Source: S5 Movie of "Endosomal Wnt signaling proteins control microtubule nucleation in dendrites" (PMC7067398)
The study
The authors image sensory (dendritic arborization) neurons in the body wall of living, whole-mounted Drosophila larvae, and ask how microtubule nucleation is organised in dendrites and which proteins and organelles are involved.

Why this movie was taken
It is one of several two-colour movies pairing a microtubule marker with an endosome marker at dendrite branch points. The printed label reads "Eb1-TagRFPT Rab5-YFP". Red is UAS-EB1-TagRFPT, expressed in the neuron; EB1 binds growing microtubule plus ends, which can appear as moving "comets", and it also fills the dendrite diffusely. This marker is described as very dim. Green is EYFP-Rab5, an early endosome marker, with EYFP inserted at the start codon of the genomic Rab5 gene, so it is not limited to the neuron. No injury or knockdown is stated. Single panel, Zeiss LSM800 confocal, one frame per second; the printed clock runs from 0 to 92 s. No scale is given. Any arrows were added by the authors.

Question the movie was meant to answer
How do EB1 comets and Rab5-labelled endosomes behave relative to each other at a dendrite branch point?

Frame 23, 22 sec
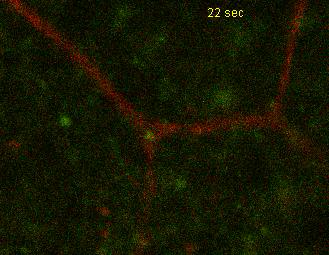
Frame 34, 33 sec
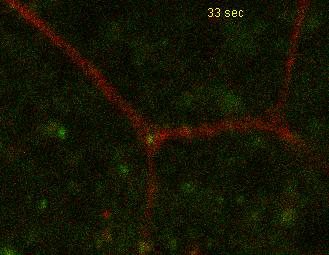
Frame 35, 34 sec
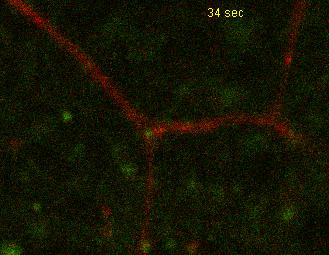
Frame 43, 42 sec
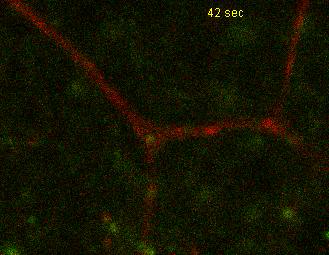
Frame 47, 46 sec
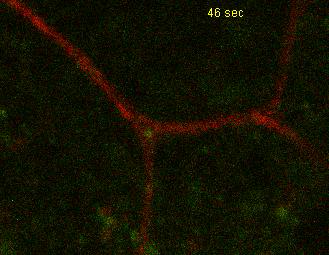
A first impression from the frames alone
Two EB1 comets start in turn beside the same retained Rab5 endosome and both grow out along the same stretch. Seen: an EB1 spot first appears at the mouth of the stretch, about one dendrite width from the Rab5 spot, at 19 s and again at about 68-69 s. Each then moves outward, and no comet is seen arriving beforehand. The authors' white arrow follows the second one at 72-77 s. Established: dendrites need local, non-centrosomal nucleation. Inference: a single early endosome could be a reusable nucleation site with a preferred direction. Neither birth is resolved, the second coincides with blur, and two cases cannot exclude chance or an end arriving out of focus.

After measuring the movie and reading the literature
Repeated microtubule starts beside one dendrite endosome
In a fly dendrite, two growing microtubule tips appeared about 50 seconds apart near the same stationary endosome and grew down the same branch, and 2 of 5 other movies of the paper show a similar pair, although whether the endosome itself launches them was not tested.

First, what was not tested: no start rate per endosome against spot-free or dsh-negative controls, no test of nucleation against rescue, and no test of direction against local polarity. Reuse of an endosome is therefore a reading, not a result.

Dendrites make microtubules locally, and the source paper proposes early endosomes carrying Wnt proteins as start sites. The question is whether one endosome is used more than once.

I registered the movie and made kymographs through every arm. The Rab5 spot persists throughout. At 19 s an EB1 comet appears at the mouth of the connecting stretch and grows outward at about 2.3 px/s, z about 3-5. After subtracting Rab5 bleed-through (slope 0.44), no arriving comet exceeds background in either entry arm, while other comets are plain. But it is first seen about 1.5 um from the endosome, leaving about 6 s of growth unseen if it began there. The second comet, printed as Fig 6B, is solid from 72 s; its birth at 68-71 s is lost in blur (z below 2).

The first reader missed that each outward comet meets an inward one head-on. After 77 s the bright spot moves back toward the junction and the outward end is faint. The last white arrows sit on that crossing.

Same-route pairs occur in 3 of 6 movies examined. In S6 an unmarked second comet stands out at 59 s beside the same Rab5 spot, on the marked comet's route. In S11 two comets leave one arr punctum 4 s apart and coexist. S13 is probable; S4 and S14 gave none. Rab5 is labelled in two of the three clear cases.

Some measurements cut the other way. S6's first comet is weak until 38 s, and dark frames precede the second. Entry arms read z up to 3.3 (S6) and 4.0 (S11) before starts, although no moving track is visible. S11's punctum is then silent for about 43 s while in place. The authors chose these movies for starts, and at their branch-point rate an extra start within 50 s has a 19-30% chance, assuming a 3-5 um branch point. Shared direction may simply reflect polarity or spot position.

The paper reports initiation from Rab5 puncta (Figs 6, 7) but, in what I read, no second start from one natural endosome. C. elegans RAB-11 endosome clusters already emit many microtubules. This is a modest extension. The deciding test is counting starts per endosome in the authors' 25 unselected five-minute movies, dsh-positive against dsh-negative.

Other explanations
1. Ordinary branch-point spawning near a spot by chance (about 30%). For: paper's control rate about 0.43 starts/um/300 s; assuming a 3-5 um branch point, an extra start has a 19-30% chance within 50 s, 11-18% within 27 s, 2-4% within 5 s. Movies were selected for starts, and 2 of 6 show no pair. Against: close starts and same route in S6 and S11; short S11 interval. Intervals were picked after seeing them, so these are not p-values.
2. Rescue of a stable microtubule ending at the mouth (about 12%). For: same track, start offset from Rab5, unresolved reappearance at 33 s. Against: authors link branch-point starts to nucleation; S11's coexisting comets exclude a single microtubule there, but not two rescued ones.
3. Comet arriving out of focus or under bleed-through (about 8%, higher for event 2 and for S11's first). For: frames 70-72 blurred; S6 and S11 arm readings above. Against: bleed-corrected arrival test inside the null for event 1.
4. Drift or display artefact: rejected; registered kymographs show continuous tracks.
Same direction, separately: local polarity or spot position explains it as well as an endosome preference does.

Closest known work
Nearest: PMC7067398 (source, opened). Same: EB1 comets initiating at Rab5/Wnt puncta at branch points, including this movie's event 2. Left as new: the unmarked second comets (main event 1, S6 at 59 s; S11's first comet is visible in Fig 6E but undiscussed) and their shared route.
PMC11703082 (opened, keyword passages): skin-cell Wnts position branch-point nucleation; spawning counted per branch-point region, no repeat use of one endosome in passages read.
PMC7375809 (opened, keyword passages): C. elegans RAB-11 endosome cluster emits numerous microtubules in a growing dendrite tip. Same: repeated emission from endosomes. Differs: a cluster, outgrowing tip, both directions.
Golgi-outpost nucleation (Ori-McKenney 2012) seen only as cited in PMC7375809; not opened.

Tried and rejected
A faint raw-red line from about -15 px to the Rab5 spot at 9-18 s looked like an arriving comet; it weakened greatly after bleed subtraction and the arrival test was inside the null, though a weak residue remains. A slow lower-arm trace at 55-75 s was still about 80 px away by 75 s. I dropped my earlier use of S11's silence after the punctum leaves: it was also silent for about 43 s while the punctum was present. S4 kymographs cross several moving spots and gave no attributable pair. S13: dsh and EB1 share one colour, so the starting punctum is unclear. The S6 right arm was judged on the kymograph only, not scored.

